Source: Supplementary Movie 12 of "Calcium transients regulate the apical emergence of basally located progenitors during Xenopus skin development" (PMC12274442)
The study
The authors use Xenopus laevis embryos to ask whether intracellular calcium plays a part in how multiciliated cells (MCCs), which start out below the surface, join the overlying skin epithelium, and whether it affects the actin network at their apical surface.

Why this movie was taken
It is a photobleaching (FRAP) experiment on apical actin in single MCCs of living stage 22 embryos. The embryos express mKate-tagged beta-actin, shown in grey (brighter means more labelled actin). Left panel: MCC in a control embryo. Right panel: MCC in an embryo treated with 2APB, a drug that blocks IP3 receptors and other membrane calcium channels; the dose for this movie is not stated. Confocal imaging with a 63x objective; bleaching used the 543 nm laser at full power, and recovery was followed for 30 frames at 1 s intervals. The printed clock runs from 0 to 33 sec over 34 frames. The bleached area is not marked, the exact bleach frame is not stated, and no scale bar is visible.

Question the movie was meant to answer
How does the apical actin signal change after bleaching in each cell, and does its recovery differ between control and 2APB treatment?

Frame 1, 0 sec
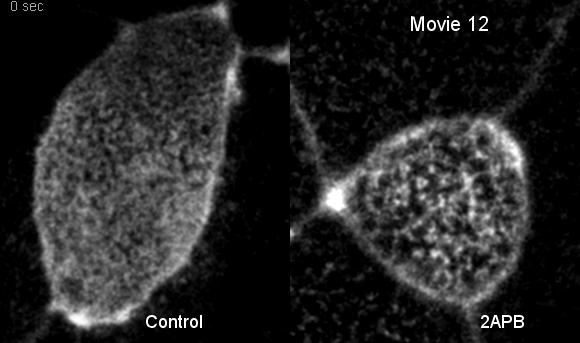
Each multiciliated cell (MCC) has an apical face exposed among larger skin cells, and the labelled actin there forms a medial network bounded by a junctional cortex. In work on *Xenopus* skin, MCCs rise from the inner layer, insert at vertices where outer cells meet, and expand their apical domain, partly through pushing by assembling actin. The mature meshwork also anchors and spaces basal bodies, the bases of the cilia.

Such a network is normally renewed as filaments lose subunits and new ones assemble. Bleaching darkens mKate-actin in place, so returning signal would report unbleached actin arriving by diffusion and incorporating into filaments. 2APB tests whether calcium channel activity influences that turnover.

Both MCCs have already opened a surface domain, with neighbour junctions meeting their margins. The control cell carries a fine, nearly continuous medial mesh, with actin concentrated at its border and corners. The 2APB cell has a rounded-triangular face and coarser actin clumps separated by dark gaps, plus a very bright accumulation at one vertex. This could reflect poor network assembly, but an earlier stage of emergence could look similar. The small dim patch near the control cell's lower end cannot yet be called a bleach spot, and turnover cannot be judged from one frame.

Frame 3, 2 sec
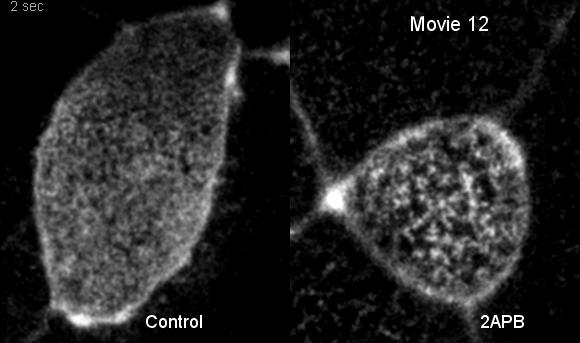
Neither MCC has changed its apical architecture in these two seconds, and no sharply darkened region has appeared in either actin network. With 34 frames in total and 30 given to recovery, these are probably baseline images before bleaching.

The 2APB cell keeps its coarse pattern: a bright actin bar, a diagonal strand and the strong vertex accumulation all stay in place. The gaps between the clumps are therefore real features of this network that last for at least seconds. Persistence does not mean the filaments are static, because subunits can exchange while a structure keeps its shape. The finest speckles change between frames in both cells, but imaging noise could explain this as well as turnover.

The control mesh also holds its form. Its small dim patch near the lower end stays in the same place at about 70% of the mesh around it, so it is probably a thin spot in the actin network rather than a momentary focus effect.

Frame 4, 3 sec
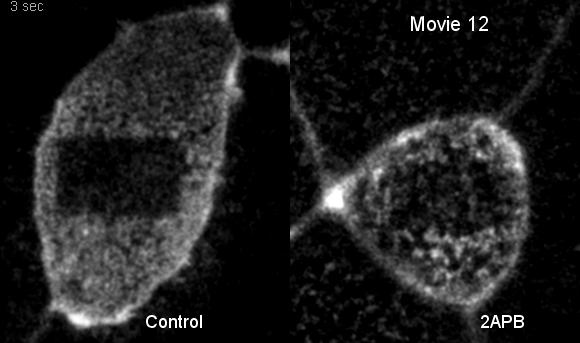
The laser has now silenced most of the mKate on actin in the middle of both apical networks, leaving just under a fifth of the earlier signal in the control zone and about a fifth in the 2APB zone. This fixes the bleach between 2 and 3 sec and confirms that the earlier frames were baseline. The filaments are presumably still there: neither cell's outline recoils, as might be expected if a tensed meshwork had been cut.

In the control MCC the dark rectangle has sharp, straight edges against an unchanged mesh. Most labelled actin there must therefore be held in place over about a second, as expected for filaments, since free monomers would blur such an edge.

In the 2APB cell the bright bar dims to a faint line and the central clumps fade, while clumps nearer its margin survive. Its zone looks ragged only because the network is patchy: compared with the same cell before bleaching, its borders are as straight as the control's. The bleach removes a similar share of the apical signal in both cells, roughly 18%, so neither starts with a clear shortage of unbleached apical actin. Faint signal remains in both zones, from incomplete bleaching or very early return.

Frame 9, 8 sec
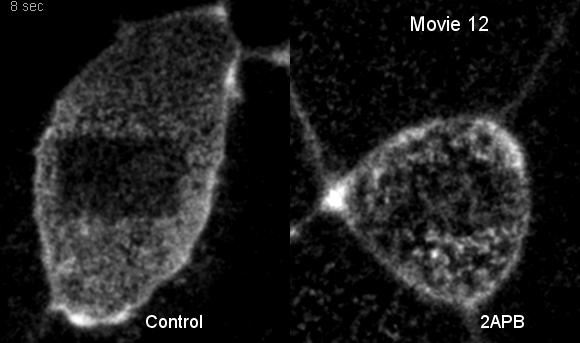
Both MCCs hold most of their bleached actin in place, yet exchange has clearly begun. Five seconds on, each zone has gained about eight percentage points of its pre-bleach signal, reaching about 26% in the control and 30% under 2APB, and the rise was quickest in the first seconds. Monomers diffusing freely would cross a zone this small within seconds, so the slow step is probably filament turnover: bleached subunits must leave before labelled ones can take their place.

In the control cell, the rectangle brightens throughout while its edges stay as sharp as they were and do not move inward. The surrounding mesh is therefore not flowing into the gap as a sheet, and labelled filaments are not spreading far sideways. Both points favour local exchange with a mobile pool of subunits.

The 2APB cell gains a weak haze, while the clumps bordering its zone stay put. A faint strand along the line of the former bar persists, supporting the idea that bleaching left filaments in place. Neither cell clearly leads yet, since the two gains are about equal. The unbleached mesh dims by roughly 8% in both cells, largely from imaging, so the raw rise understates recovery.

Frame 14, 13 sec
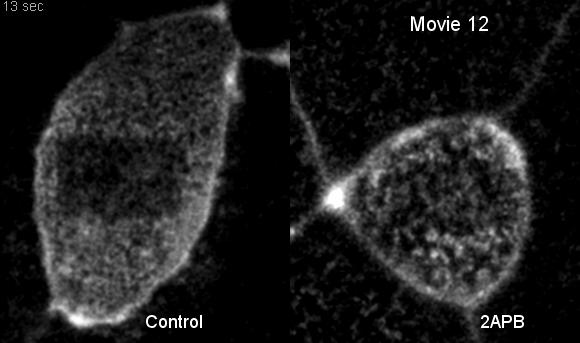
Labelled actin keeps returning slowly to both bleached networks, but at ten seconds after the bleach most of the lost signal is still missing. In the control MCC, the rectangle reaches about 30% of its pre-bleach signal. It loses contrast because its interior brightens and the surrounding mesh dims, while its edges keep their place and sharpness. That fits gradual subunit exchange throughout a stable network rather than filaments spreading in from the sides.

In the 2APB cell, fine grains now fill the zone, which reaches about 36% of its own pre-bleach signal. The bright bar has not regained its strength, although a faint line still marks its place and brightens along with the rest of the zone, so some of its filaments have probably survived.

The neighbouring clumps also dim, largely through imaging, which lowers contrast without any recovery. Set against that dimming, recovery stands near 34% in the control and 41% under 2APB. The 2APB cell is thus slightly ahead, but one cell of each kind cannot assign that lead to the drug.

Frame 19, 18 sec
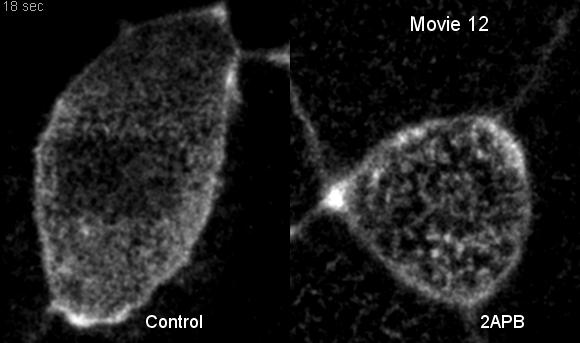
Both apical networks continue to exchange actin slowly: about 15 seconds after the bleach, neither has regained its original medial signal. In the control MCC, the rectangle is a little less distinct but still clearly darker than the mesh around it. It has gained only about three percentage points in these five seconds, to about a third of its pre-bleach signal, and the dimming mesh adds to the loss of contrast. A large share of its filament subunits must therefore stay in place for longer than 15 seconds.

In the 2APB cell, the zone rises by about five points, to roughly 41%. Its grains largely keep their positions from frame to frame, so they are real structure in the network more than noise. A faint diagonal strand lies where one lay before the bleach, probably a bundle that survived and is taking up new subunits. The clumps bordering the zone also hold their positions, which argues against the coarse network flowing inward to fill it.

Relative to each cell's unbleached medial actin, recovery is near 39% in the control and 48% or slightly more under 2APB. The gap is widening, though these remain two single cells.

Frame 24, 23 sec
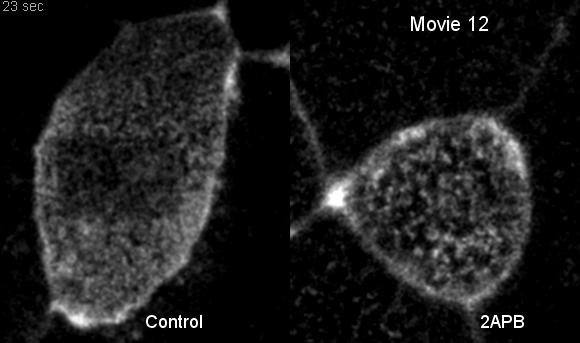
Both MCCs go on exchanging apical actin at a modest rate, so about 20 seconds after the bleach each network still contains many bleached subunits. The control zone gains about three percentage points, to 37% of its pre-bleach signal, and its edge is harder to trace only because contrast is falling. A continuing slow rise fits filaments that replace subunits gradually, perhaps because crosslinking or capping slows their disassembly. It is too early to call the missing signal a permanently immobile fraction.

In the 2APB cell, the grainy signal rises by about four points, to 45%, so its recovery has not flattened. The central bar remains only a faint line. The diagonal strand still lies along its pre-bleach course, as do the bordering clumps, which supports a surviving framework in which subunits turn over.

Because the bleach removed a similar share of apical signal from the two cells, the higher 2APB signal is not easily put down to a larger unbleached reserve. Its actin might exchange more readily, but a difference in developmental stage or normal variation between cells would look the same.

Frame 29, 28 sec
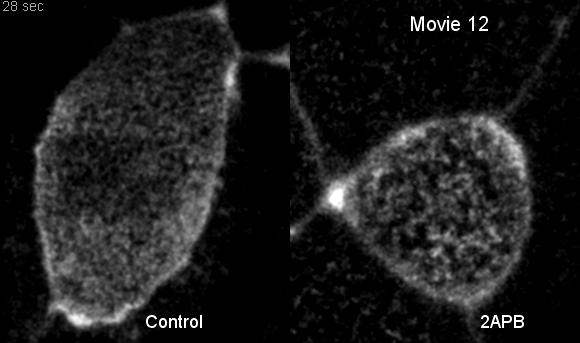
Exchange continues in both MCCs without speeding up, and about 25 seconds after the bleach both networks still hold bleached subunits. The control zone gains only about two percentage points, to 39% of its pre-bleach signal, but the mesh around it loses more than that. Relative to that mesh, recovery climbs from about 44% to 50%, so it is not yet levelling off. The rise is uneven: the part toward one lateral border has almost stopped brightening and stays darkest, leaving a pool there that exchanges more slowly, perhaps because it is crosslinked or capped.

In the 2APB cell, the zone gains about four points, to 49%. Its strongest feature, the bar, is still only a faint line, while the clumps bordering the zone and a dark gap near the cortex keep their positions. This coarse network thus holds its layout while its subunits exchange.

Both apical outlines are steady, so area change is not diluting the signal. The 2APB cell remains ahead, at about 60% or a little more relative to its own unbleached actin, but a drug effect still needs curves from several cells.

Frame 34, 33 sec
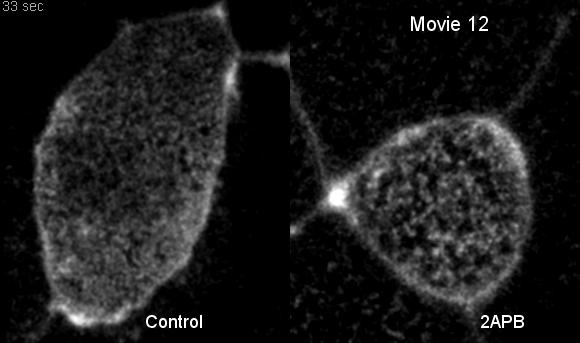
Both MCCs end the recording with part of their apical actin still unexchanged, and neither has reached a clear plateau about 30 seconds after the bleach. The control zone finishes near 40% of its pre-bleach signal and the 2APB zone near 51%. The gain over these last five seconds is small, about two percentage points in each, but the surrounding actin keeps dimming, so relative recovery still rises, to about 53% and 65 to 69%.

In the control cell, the zone has blended into the mesh on one side but stays darker toward the opposite lateral border, without shifting or spreading. This fits local subunit exchange in a stable network, with a slower pool on one side of the zone, though part of the blending comes from dimming of the mesh.

In the 2APB cell, the central bar never regains its strength but a faint trace follows its line, and a short diagonal strand and the clumps bordering the zone keep their places. The coarse framework therefore persists while much of its actin exchanges. In this pair the 2APB cell recovers more, but two cells cannot establish that 2APB changes actin turnover.

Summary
Each MCC bears an apical actin meshwork inside a junctional cortex. In general, subunit exchange renews such networks, and the returning mKate signal reports unbleached actin arriving. At 0 to 2 sec the control MCC has a fine, nearly continuous mesh, while the 2APB MCC has clumps, gaps and a bright actin-rich vertex. In other *Xenopus* work, 2APB truncates the MCC network into small actin fragments, and short actin pegs also mark early MCCs (PMC11942550), so drug or stage could explain this. Between 2 and 3 sec the laser removes about four fifths of the medial signal in both zones, without visible recoil. Both zones then recover quickly for a few seconds and slowly thereafter, with no clear plateau by 33 sec. The edges of the control zone keep their place and sharpness while its interior brightens, which favours local exchange over inward flow or filament spreading. The 2APB zone refills as grains that keep their positions, and its bright bar survives only as a faint line. Unbleached actin dims by about a quarter, largely from imaging, which exaggerates the blending. Both outlines hold.

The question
The movie answers it for these two cells. Actin signal drops to just under a fifth (control) and about a fifth (2APB) of baseline at 3 sec, then returns to about 30% and 36% at 13 sec, 37% and 45% at 23 sec, and 40% and 51% at 33 sec. Set against the dimming of each cell's own unbleached medial actin, the final values are about 53% and 65 to 69%. Recovery is incomplete in both and greater in the 2APB cell, with the gap opening from about 13 sec. The bleach took a similar share of apical signal in each, roughly 18%, so this does not explain the gap. In frog epithelium, stabilising medial actin filaments with excess anillin lowers actin recovery (PMC6424563), so the 2APB network may be less stabilised, but that is a guess. Without a plateau the mobile fraction cannot be fixed, and one cell per condition cannot separate the drug from stage or cell variation.

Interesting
First, the 2APB zone keeps its old pattern after bleaching. Clumps, a diagonal strand and a trace of the bar lie where they did before, far better matched than chance. Part of this is residual label, because the pattern is already there just after the bleach; the newly returned signal follows it only weakly and also fills the former gaps. A surviving framework could therefore persist while exchangeable actin spreads more evenly. I am fairly sure of the persistence, less so of the split. Bleaching cells that also carry a basal body marker such as centrin would test whether basal bodies set the pattern.

Second, recovery is uneven within one apical face. By 33 sec the control zone has returned to about 33% toward one lateral border and 48% toward the other, although the unbleached actin beside each dims alike. The 2APB zone is uneven too, so this need not reflect planar polarity. I am fairly confident of the difference in this cell but not of its cause. Bleaching matched spots across oriented cells would test it.

Third, one vertex of the 2APB cell keeps a very bright actin accumulation throughout. It could mark high junctional tension, or an early stage of emergence. Its presence is certain, but its link to 2APB is not. Stage-matched counts, vertex laser cuts and drug washout would separate these.

